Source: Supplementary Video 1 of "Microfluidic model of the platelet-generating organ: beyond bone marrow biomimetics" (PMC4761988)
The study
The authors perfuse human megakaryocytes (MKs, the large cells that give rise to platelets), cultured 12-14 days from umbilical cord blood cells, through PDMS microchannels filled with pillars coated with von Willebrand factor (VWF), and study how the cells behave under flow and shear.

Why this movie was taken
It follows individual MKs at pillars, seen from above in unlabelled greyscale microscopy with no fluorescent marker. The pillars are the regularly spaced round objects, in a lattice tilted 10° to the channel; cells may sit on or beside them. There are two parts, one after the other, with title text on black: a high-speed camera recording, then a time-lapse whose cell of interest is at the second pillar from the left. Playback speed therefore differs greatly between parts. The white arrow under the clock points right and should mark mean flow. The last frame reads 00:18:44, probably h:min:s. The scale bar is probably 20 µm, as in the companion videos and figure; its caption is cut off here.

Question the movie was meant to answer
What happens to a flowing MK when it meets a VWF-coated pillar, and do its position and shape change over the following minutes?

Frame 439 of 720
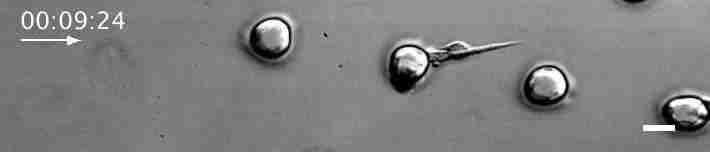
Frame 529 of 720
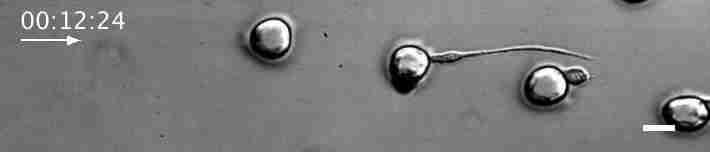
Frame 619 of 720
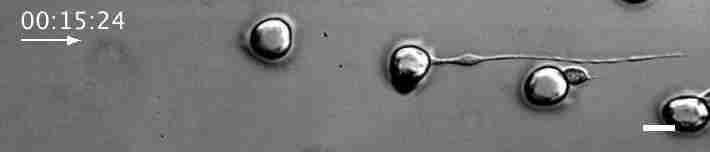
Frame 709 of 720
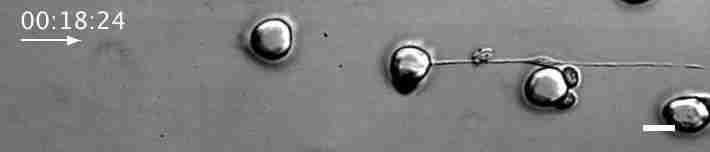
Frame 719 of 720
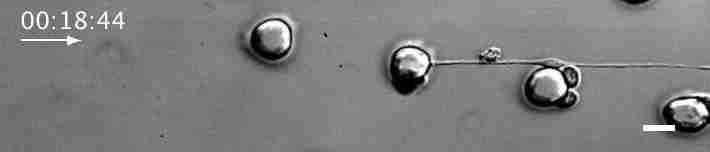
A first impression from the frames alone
Two anchored cells change abruptly and in opposite ways in the same 4 s interval. Seen: by the earlier frame-by-frame notes, between 00:16:12 and 00:16:16 the thick segment jumps about 15 µm downstream while the third-pillar cell loses its taper and fine filament and becomes round. The sheets bracket this (taper present at 00:16:00, round at 00:16:40), and the background looks somewhat darker at 00:16:40. Inference: a plain flow stop should let both cells relax, and a plain surge should stretch both. A surge that extended the long thread but tore off or detached the short taper would fit, and so would a recording gap. A third option is mechanical coupling, because the thread passes within several µm of the third-pillar cell before the jump and a bond between them could have let go. If the taper was cut off, this would be an unreported fragment release; if it retracted, it would show fast elastic recoil. These readings have very different meanings.

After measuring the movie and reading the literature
Platelet-forming thread jumps as its neighbour rounds up
Once in one recording, within a single 4-second interval, the thick part of a long megakaryocyte thread slid about 15 µm downstream while a cell on the next pillar lost its point and rounded up; the event is real, but its cause was not seen and a link between the two cells is untested.

What is missing comes first. No image inside the decisive 4 s was available and there is no flow record, so the cause is untested. What is seen is one event in two cells of one recording.

A megakaryocyte held on the second pillar is drawn by flow into a long beaded thread. Between 16:12 and 16:16 its thick segment moves from x = 476 to 500 px, about 15 µm, and stays there; it is the only such jump in 25 clean steps, whose median is 1 px. In the same interval the short tapered cell on the third pillar loses its point and filament and becomes round.

This is not a recording fault. The clock is even, pillars stay fixed, and Video 3, another edit of the same recording with stamps offset by 2 s, shows the same change. Background darkening is slow, reverses and recurs without a jump.

The neighbour's change is the weaker half. It had been shortening for minutes, from an edge at 599 to 585 px, and lost a further 3 px in the event. It had 3 shortening episodes in 94 tested positions; the thread jumped in only 1 of them. Its dark area fell 22%, but a rounding cell hides volume in depth, so shedding and retraction cannot be told apart.

Whether the far thread moved by about 49 px or 4 px is unsettled; Video 1 favours the larger value and Video 3 does not decide. For the next 32 s the far markings barely advance while the thick segment creeps on, which would suit relaxation after over-stretch (inference).

Candidate causes are nearly level. A passing cell or clump may have struck both: one is at the fourth pillar at 16:16 and another below the neighbour at 16:18. But visitors are constant, and 3 of 3 earlier or later encounters with the thick segment caused no jump. A flow surge has no independent marker. Release of a bond to the neighbour fits the directions, and the thread later anchors at that pillar, yet markings beyond it moved freely beforehand. Coincidence is not negligible. A flow stop has the wrong sign.

The paper follows this cell. Fig. 3b marks 'reorganization of proplatelets' at about 16 min, probably this event, and the text reports pauses and accelerations. Only the neighbour's simultaneous rounding goes unmentioned in what I read. Single, unrepeated and open to ordinary causes, it scores low.

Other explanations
1. Brief flow surge, about 25%. For: would stretch the thread and could strip a thin tip; a peristaltic pump was used (Fig. 1). Against: no independent marker; brightness is not one; no other anchored cell in the field offers a clean test.
2. Release of a local attachment (thread to neighbour or third pillar, or slip at the second-pillar anchor), about 25%. For: thread and neighbour are a few pixels apart in projection; the same thread is later held at the third pillar while its proximal part bows (Fig. 3b phase 2). Against: markings beyond the neighbour were already advancing 2 px per step before the jump, so no firm pin; the neighbour's filament points downstream, not at the thread.
3. Coincidence, about 15%. For: the neighbour was already retracting; 2 of its 3 shortening episodes had no thread jump (625-627; 545-553: thread tip advances smoothly in the kymograph). Against: same 4 s interval.
4. Flow stop, under 5%: would move the thick segment upstream.
5. Missing time, splice, stage shift or focus change, under 2%.
6. Thread rupture out of view: not excluded if the +4 px distal shift is right; by itself it should make the thick segment recoil upstream, not move down.
7. Fragment shed by the neighbour: cannot be separated from retraction; area fell but the cell rounded and depth is unseen, and no fragment is visible.

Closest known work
PMC4761988 (source, opened) is nearest: same cell, with pauses, accelerations, 'reorganization of proplatelets', anchoring to a second pillar and retraction of the residual chain. Left as new: only that the neighbouring cell lost its taper in the same 4 s interval, 1 case. PMC8540318 (opened, keyword passages only): trapped megakaryocyte-line cells elongate and fragment in a chip under bright field; no sudden slip or paired neighbour in the passages returned. PMC3667798 (not opened, abstract): VWF and shear promote proplatelet formation. PMC13385270 (not opened, abstract): platelet tethers stay anchored while the body detaches under flow; different cell. Six searches gave no report of such a pair in titles and abstracts.

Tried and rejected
Missing time, stage shift, splice (Video 3), brightness as flow marker. A first impression of distal rupture with the tip at x about 700 was dropped in favour of a gap carried about 49 px downstream, but the weaker +4 px match keeps it possible. Passer counts (18-49 transient objects per 30 frames in the last bins up to 720, the growing thread included) show no clear break, so they do not test flow. The proximal-thread step detector was dominated by cells on the thread and missed the event, and the whole-field detector ranks it third with other changes higher. Area conservation is not decisive. Even-numbered frames were unavailable.

